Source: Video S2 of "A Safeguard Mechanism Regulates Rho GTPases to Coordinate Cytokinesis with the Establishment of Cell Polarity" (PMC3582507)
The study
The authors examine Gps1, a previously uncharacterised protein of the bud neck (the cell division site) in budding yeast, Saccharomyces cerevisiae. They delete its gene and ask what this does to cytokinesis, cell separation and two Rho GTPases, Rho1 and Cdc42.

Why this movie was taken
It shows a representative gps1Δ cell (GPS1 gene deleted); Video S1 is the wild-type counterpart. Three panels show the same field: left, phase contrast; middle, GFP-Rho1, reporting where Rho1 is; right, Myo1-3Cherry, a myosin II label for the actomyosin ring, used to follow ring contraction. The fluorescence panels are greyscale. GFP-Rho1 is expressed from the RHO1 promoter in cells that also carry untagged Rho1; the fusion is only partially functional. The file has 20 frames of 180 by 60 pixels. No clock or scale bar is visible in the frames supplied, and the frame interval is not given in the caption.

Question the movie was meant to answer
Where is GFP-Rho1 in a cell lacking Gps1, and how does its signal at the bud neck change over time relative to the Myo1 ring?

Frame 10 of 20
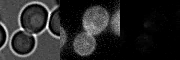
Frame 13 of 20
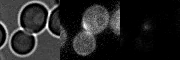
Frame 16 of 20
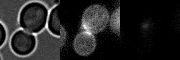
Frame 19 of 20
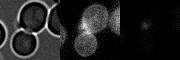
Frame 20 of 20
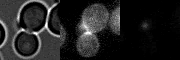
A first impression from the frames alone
A second wave of Rho1 reaches the old neck without a Myo1 ring. Frames show two episodes at one site. The first GFP-Rho1 peak (frame 5) coincides with Myo1 closure and fades by frame 8. A slower rise starts around frame 11 and gives a bright band by frames 16-17 and again in frame 20, with no Myo1 between the cells. A simple retention defect explains the fading but not the return. The wild-type counterpart also has a late Rho1 band on the daughter's edge, so Gps1 may normally bridge two separately driven recruitment phases that merge into one plateau in wild type (inference). The second phase could serve wall repair, septum remodelling or daughter polarisation.

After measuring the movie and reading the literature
Rho1 returns to the old yeast neck
In one yeast cell lacking Gps1, the protein Rho1 gathers at the division site as the myosin ring closes, fades, and about ten minutes later gathers there again without myosin, next to a new bud site that appears slightly earlier.

The count is one. In the only scorable gps1Δ movie cell, Rho1 left the old division site and came back. Whether this is general was not testable, and the printed evidence is mixed: a kymograph of another gps1Δ cell shows no clear second peak, and a further cell in Fig S6G shows a modest daughter-side band at 16-24 minutes, judged by eye.

Budding yeast reuses its division site. Rho1 first supports ring contraction and septum building; soon afterwards a haploid cell sets up its next bud nearby. The source paper says that without Gps1 the first Rho1 pool is not held and reappears only at the new bud tip.

Here neck GFP-Rho1 peaks at frame 5 as the Myo1 ring disappears, falls by frame 10 and rises from frame 11 (fitted amplitude 164, 76, then 158 and 165 at frames 16 and 20). A fixed-size region agrees (210, 139, 187, 206). Neck Myo1 stays absent. Other measures are weaker: the late band is shorter, so its total recovers to 71-89%, and an interface-based band recovers little without normalisation.

The mother's new bud site lies 7-8 pixels away and appears first. In frames 11-15 it joins the neck in one strip; in frames 16-20 there are two peaks with a dip. The late signal is therefore largely separate, but its start may not be.

Wild type offers a plain reading. Rho1 stays at the neck, then follows the daughter's edge while the mother makes a separate bud (1 movie); the paper draws and shows this. I favour the same late pool in gps1Δ, exposed because the septal plateau is missing. The main rival is the mother's patch spreading back, as reported for Cdc42 in 38% of gps1Δ cells (n=16). Geometry conflicts on which cell owns the band: rim distance favours the daughter, but the band does not move with it.

The paper's averaged curve (n=6) ends at 12 minutes, near frame 9, in the trough (frame matching mine). Among partners, Myo2 rises again (n=3, wide errors), while Fks1 and Sec3 do not. Two differently driven Rho1 phases are already in print.

So the fade and return are seen. Cause, mechanism, daughter ownership and Gps1 as a bridge between phases are untested. Extending the six-cell curves past 12 minutes, with separate neck and patch regions, would settle how common it is.

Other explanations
(a) Mother polarity patch spreading back into the old neck, a Rho1 counterpart of the Cdc42 return (about 25%). FOR: continuous strip in f11-15; patch rises first; the band does not move with the daughter; the paper reports Cdc42 return in 38% of gps1Δ cells (n=16, Fig 4A) and Video S5 shows a bright late Cdc42 neck (1 cell). AGAINST: that return correlated with daughter death, and this daughter looks alive to f20 with new Myo1 staying beside the neck.
(b) Patch blur, or the new bud's tip against the daughter (about 10%). FOR: the bud emerges into the same crevice, the daughter rotates in f17-20, fitted spill reaches 49 of 165 at f20. AGAINST: dip between two peaks; neck exceeds patch at f16 and f20. No z-stack to settle it.
(c) Wall repair or cell-wall stress (about 4%). FOR: Slt2 phosphorylation is up in gps1Δ. No test in the movie.
(d) Focus, bleaching or display artefact (about 1%). FOR: phase contrast texture drifts and one estimator recovers little in raw units. AGAINST: fit amplitude and fixed-radius ROI recover in raw units while cytoplasm declines.
The first reader's idea that Gps1 bridges two separately driven phases is compatible with the best explanation and with (a), and untested.

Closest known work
Nearest: PMC3582507 (source, opened). Same: the fade in gps1Δ; a late daughter-side Rho1 pool in wild type (Fig 1A, S1B); late return of Cdc42, not Rho1, to the gps1Δ neck; an undescribed daughter-side band in Fig S6G. Different: its text puts the reappearance only at the new bud. 
PMC4038553 (opened). Same: states from earlier work that Rho1 has two division-site phases, GEF-dependent and then GEF-independent through its polybasic tail and probably PIP2. Different: rvs167Δ and iqg1-1, no fade and return described in the passages read. 
PMC4951512 (opened by keyword): review; no Rho1 return in the passages returned. 
PMC3577668 and PMC7328677 not opened (search entries only; Cdc42 in G1).
Left as new: the measured trough and return at the old neck in one gps1Δ cell, after the point where the paper's averaged curve stops. Eight searches found no report of it.

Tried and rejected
Bleaching normalisation alone: rejected by two raw measures, though the watershed band recovers only from 100 to 113 raw and band flux only to 71-89% in f16-20. Focus: no GFP sharpness trend matching the neck, but phase texture drifts. Patch spill alone: removing the band raises fit cost by 65-218 in f9-20 and late frames show a dip, but f11-15 barely do. Assigning the band to one cell: rim distance favours daughter, co-movement does not, angles fit neither; left open. Repeat in Video S3: no trough in f1-9, stage unknown, not counted. Wild-type control: excess/D dips from 113.8 (f7) to 86.8 (f8) and back to 116.2 (f11) in a check, but most neck pixels are saturated, so 'no trough' means no comparable one.

